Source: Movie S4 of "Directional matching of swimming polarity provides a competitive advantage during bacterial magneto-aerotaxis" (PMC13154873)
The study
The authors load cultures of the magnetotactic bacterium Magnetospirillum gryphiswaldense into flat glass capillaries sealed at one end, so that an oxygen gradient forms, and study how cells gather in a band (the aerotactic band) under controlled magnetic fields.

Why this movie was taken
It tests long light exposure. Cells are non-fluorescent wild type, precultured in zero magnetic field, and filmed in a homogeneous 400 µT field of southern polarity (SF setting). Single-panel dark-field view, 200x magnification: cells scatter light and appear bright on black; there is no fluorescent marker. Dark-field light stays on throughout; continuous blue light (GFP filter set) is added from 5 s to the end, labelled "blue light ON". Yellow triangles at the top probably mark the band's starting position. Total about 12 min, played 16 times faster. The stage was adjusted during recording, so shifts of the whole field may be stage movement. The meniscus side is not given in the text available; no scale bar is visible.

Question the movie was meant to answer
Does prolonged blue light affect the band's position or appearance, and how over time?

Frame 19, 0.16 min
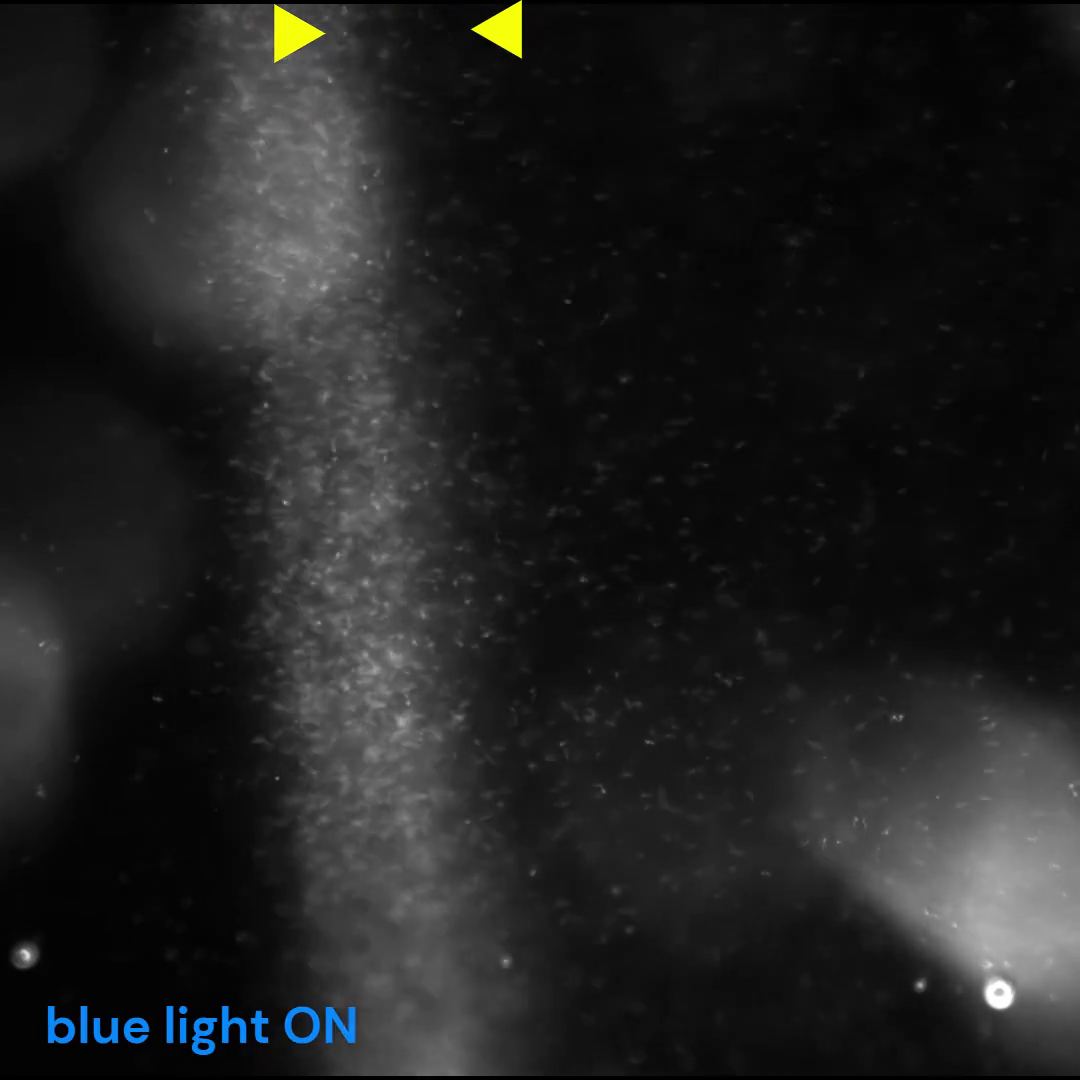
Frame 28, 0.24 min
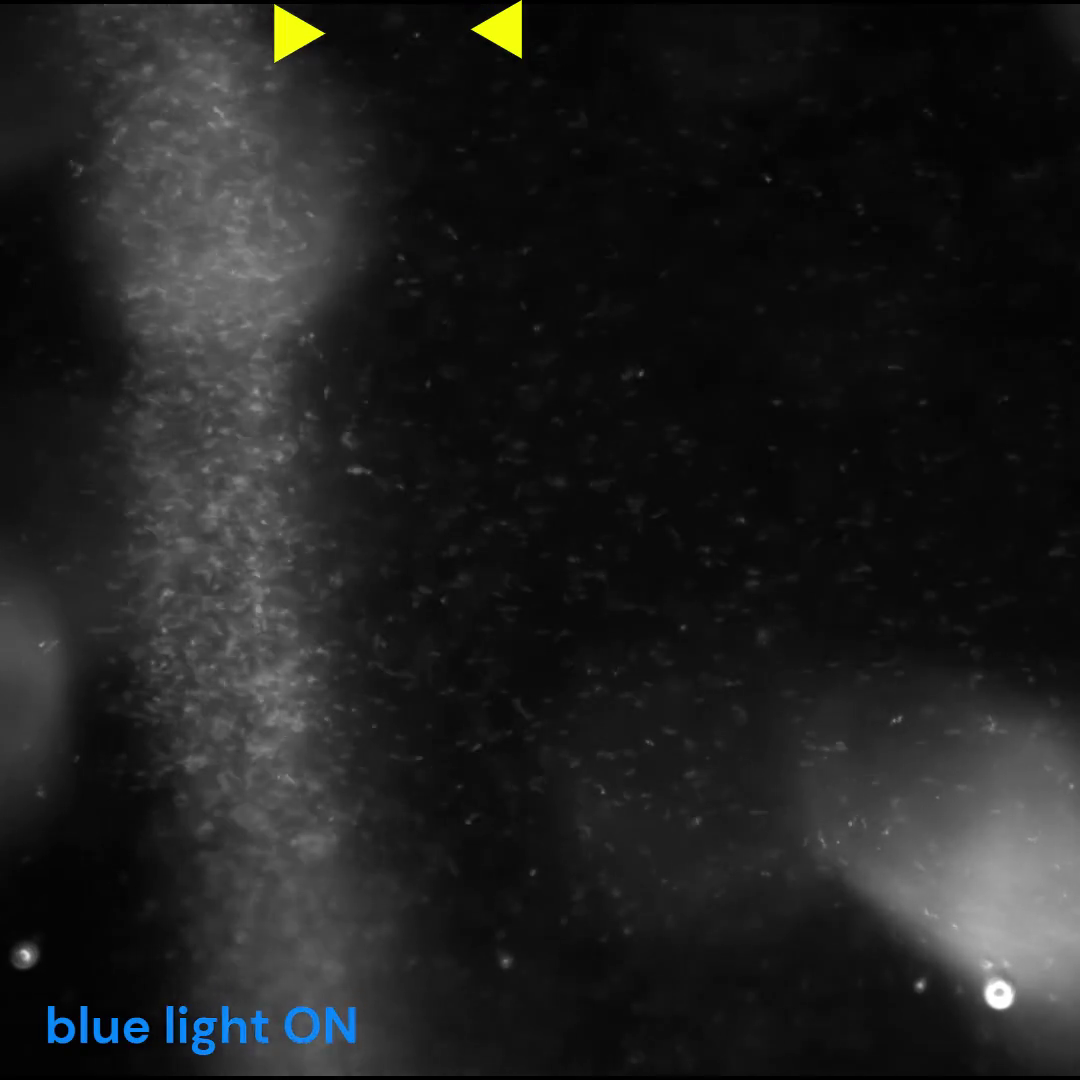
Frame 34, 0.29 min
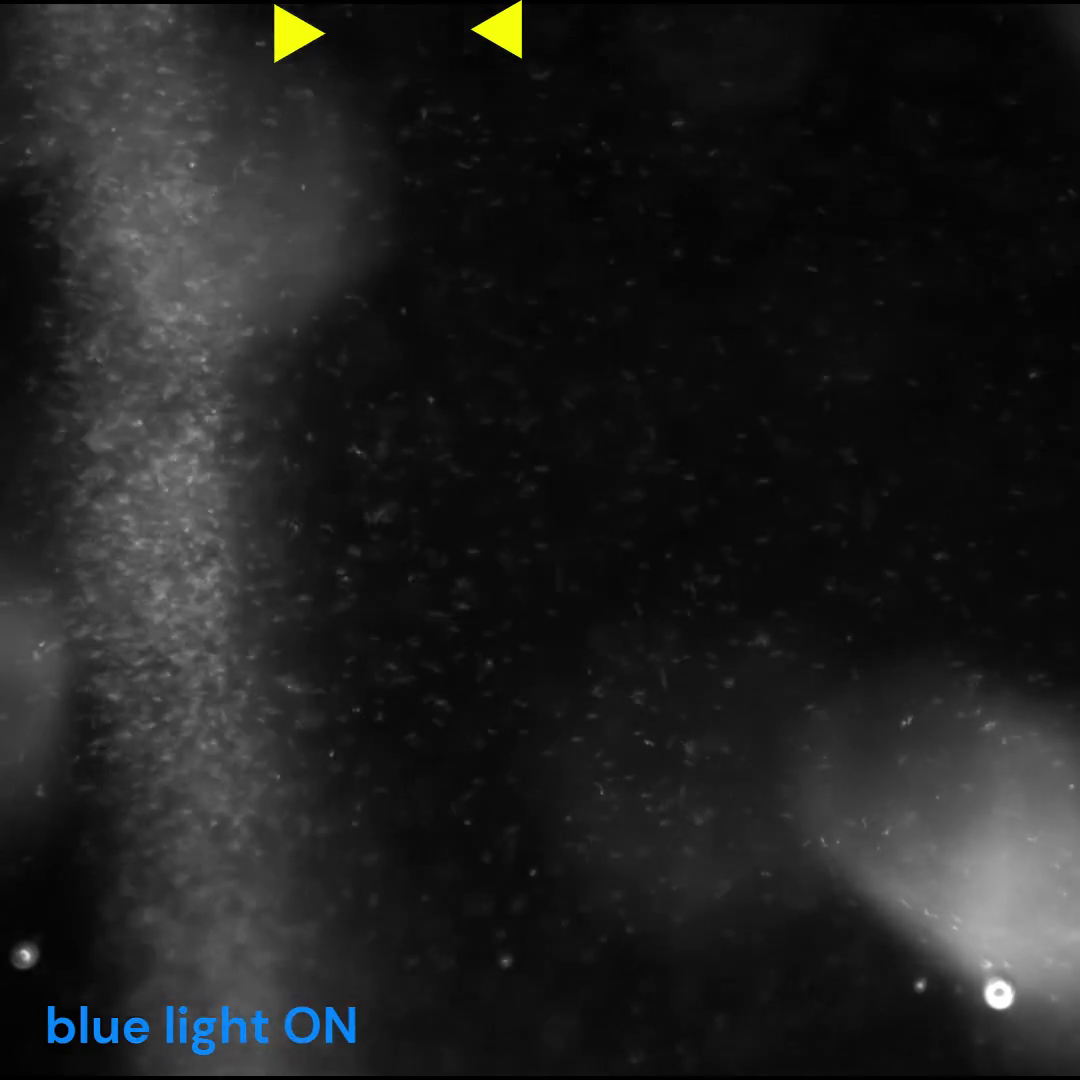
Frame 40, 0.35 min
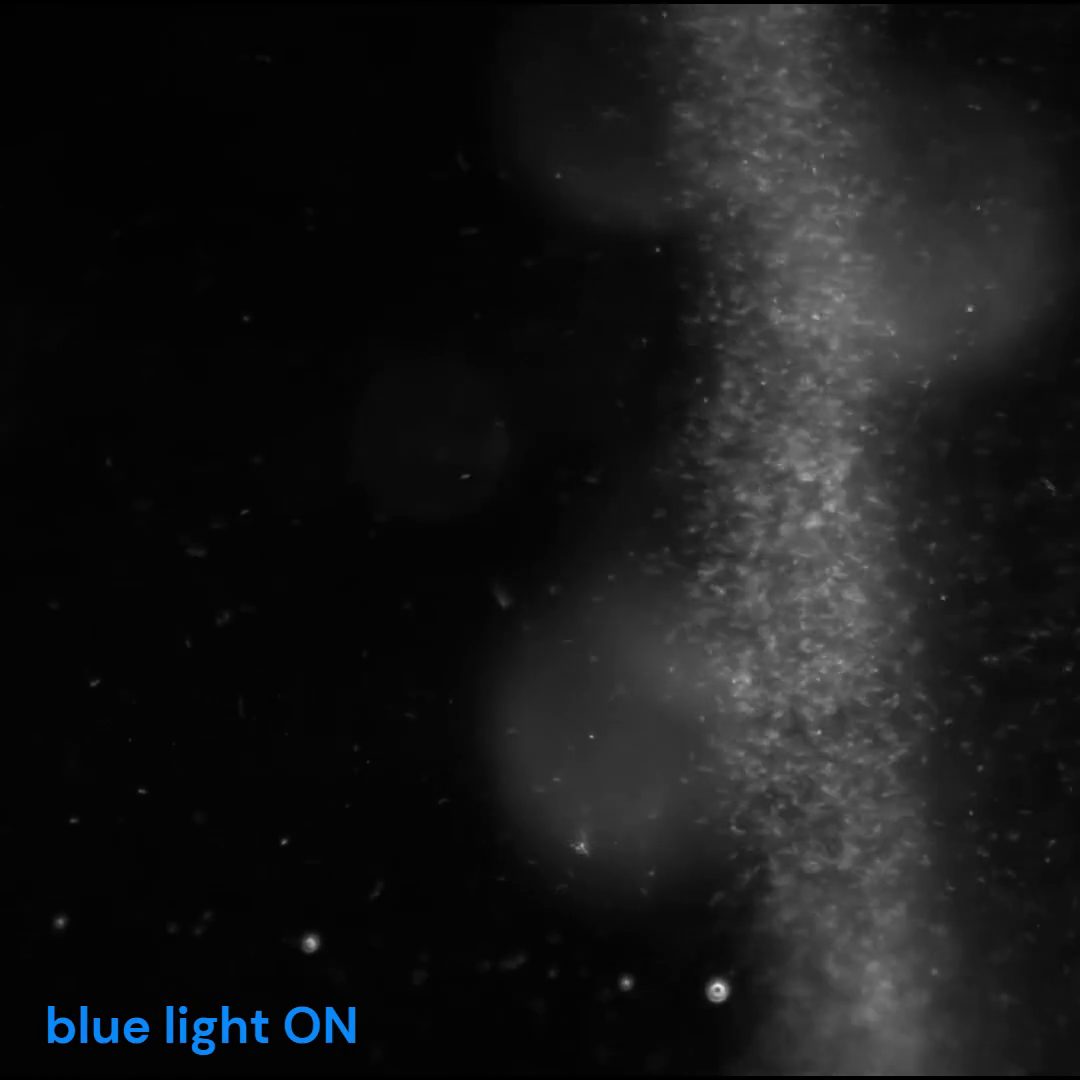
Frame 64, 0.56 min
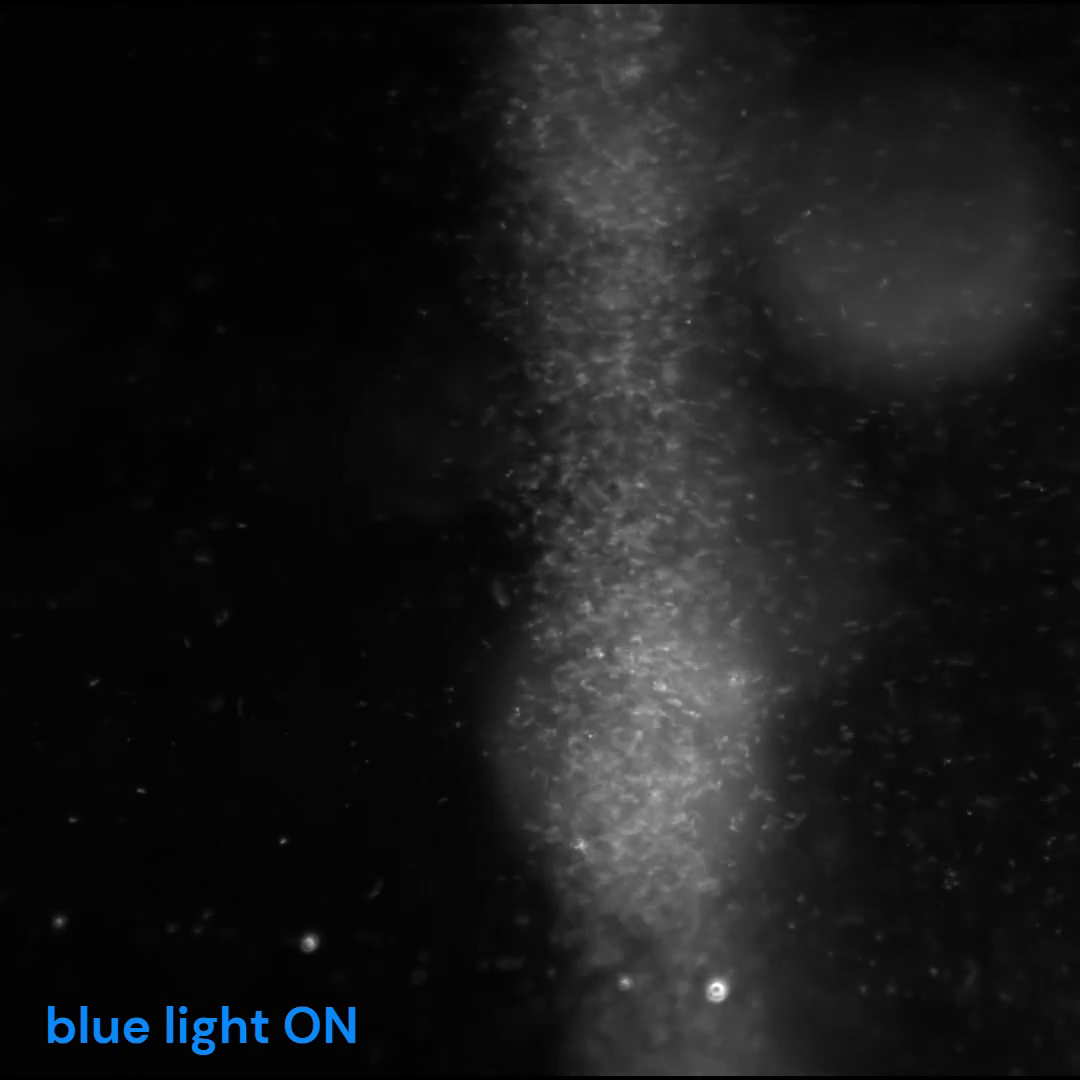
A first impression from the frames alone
After a brief linear start, displacement grows roughly as the square root of time since blue light, for about three minutes. Seen: stitched by eye across both stage shifts, displacement divided by the square root of time since light onset is lower in the first few seconds. It then stays nearly constant (within about 15%) from about 0.35 to 3.4 min and falls below that as the band stops. Inference: a rapid cell response may start the movement, after which diffusive reshaping of the oxygen profile paces it. A simple one-step rise in oxygen preference in a fixed gradient would probably settle sooner. A single exponential approach with a time constant near 1 min fits my coarse readings about as well, so the power law is only a candidate. The earlier notes describe slowing but do not look for a scaling law.

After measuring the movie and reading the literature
Square-root band movement is a coincidence, not law
In this one movie a band of magnetic bacteria under blue light seems to advance as the square root of time for about three minutes, but tracking shows it slows strongly and then speeds up again at about the time the microscope stage was moved, so the smooth law is an average over unlike phases.

Blue light drives this band of Magnetospirillum toward the meniscus and so toward oxygen. The first reader proposed that, after a brief linear start, displacement grows as the square root of time for about three minutes, as if oxygen diffusion set the pace.

What cannot be tested comes first. There is one long-exposure movie and one band, the stage was moved twice, and oxygen and the lit spot were not recorded. Any cause is therefore inference.

The reader's numbers are good. After stage correction with stuck particles, the start is near-linear at 8-9 um/s, displacement divided by root time stays between 28 and 34 from 15 to 200 s, and the overall exponent is about 0.5.

The law does not survive a look at speed. The local exponent falls from about 0.6 to 0.25 by 107 s, returns to 0.6, and falls again. The band slows to 0.84 um/s and then moves at 1.52 um/s, in both band edges and in four of five row strips. I then moved a synthetic band by a true square root through the same backgrounds and stage shifts. The tracker returned exponents of 0.47-0.53 in two of two runs, with no dip or rise. Global fit statistics alone would not separate the models, because residuals are strongly correlated.

Before the second stage move, the trace is better described by an exponential approach, with a time constant near 46 s in speckle. Extended past the move, that curve falls short by up to 74 um. A two-episode model chooses a restart at 115-120 s. The root therefore arises because a second advance fills in where the first was flattening.

Why the band restarts is open. The move at 107-110 s may have lit a fresh stretch of capillary, stirred fluid or changed focus, or the cells may have a second phase of their own. Against a stage cause, only one of two moves is followed by a clear restart and the best restart time lags by 6-10 s. The speckle jump is only about three times plateau scatter.

The companion movies cannot test three minutes. Both blue-light movies show the fast start; the non-magnetic mutant stays near-linear for 15 s; under green light the band moves at most about 4 um.

The paper reports slowing and stabilisation near 5 min and calls it adaptation. The passages read report no restart, and Fig. 7 shows another movie. The nearest oxygen-gradient papers have no light step. The square-root claim should be dropped. What remains is a caution for this movie: its slowing should not be read as adaptation until stage and lit field are held fixed.

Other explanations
For the shape of the curve:
1. One true square-root law from oxygen diffusion, about 5%. For: overall exponent 0.5; prefactor about 30 um/sqrt(s) is the same order as sqrt(D) of oxygen (about 45, established D). Against: local exponents and speed minimum, which a synthetic true root does not produce. Diffusion may still act within each episode.
2. One exponential throughout, about 5%. For: good to 107 s. Against: under-predicts by 33-74 um later.

For the cause of the restart (none tested):
3. Fresh stretch lit after the stage move, about 30%.
4. Intrinsic second phase (mixed-polarity subpopulations, oxygen feedback), about 35%. For: restart optimum lags the move; first move gives no clear restart. Against: coincidence in time.
5. Fluid stirring or refocusing from the stage move, about 25%. For: landmarks became 8-37% brighter. Against: the faster speed lasts about 40 s and both edges agree.
6. Tracking artefact, about 5%. Against: a check. Out-of-focus bodies do seem to distort the profile centre at 25-60 s.
7. Other, about 5%.

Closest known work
Nearest: PMC13154873 (source, opened): same movie. Same: slowing and stopping near 5 min. Left as new: only that the slowing is not monotonic, with one speed-up near the second stage move.
PMC4077765 (passages opened): same species; measured oxygen profiles and band position over 30-120 min with a diffusion-consumption model; no light step, no root-time displacement in passages read.
PMC6525433 (passages opened): Azospirillum band model, stable within about a minute; no light step.
PMC6817740 (passages opened): same species under intense 450 nm light; cells slow and stop, authors suspect light overdose limited to the lit area (about 1.2 mm2); no band.
PMC12442639 (passages opened): FAD-dependent oxygen receptor complex in this species; possible sensor, no light kinetics.
PMC6532209 (abstract only): photoreceptor genes in Magnetospirillum.

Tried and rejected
- Square root, power, log, hyperbola, one and two exponentials, linear-then-root and saturating root over several windows. Residuals are strongly correlated; with a rough effective sample size the AIC differences over 0-200 s nearly vanish (28-34 for the profile), so global fit quality alone does not reject the root. The local exponents and the synthetic control do.
- Restart at the first stage move: speckle improves from 2.2 to 1.6 um at 14 s but equally at 30-35 s; profile prefers 35-40 s. Not shown.
- Two-exponential extrapolation from 15-107 s: degenerate, discarded.
- Earlier statement that the 108 s speckle jump stands out was too strong: +0.74 against +0.65 elsewhere.
- Movie S1 after about 8 s: band leaves the frame.
- Two speed values centred at 104 s include blurred stage-move frames, discarded.

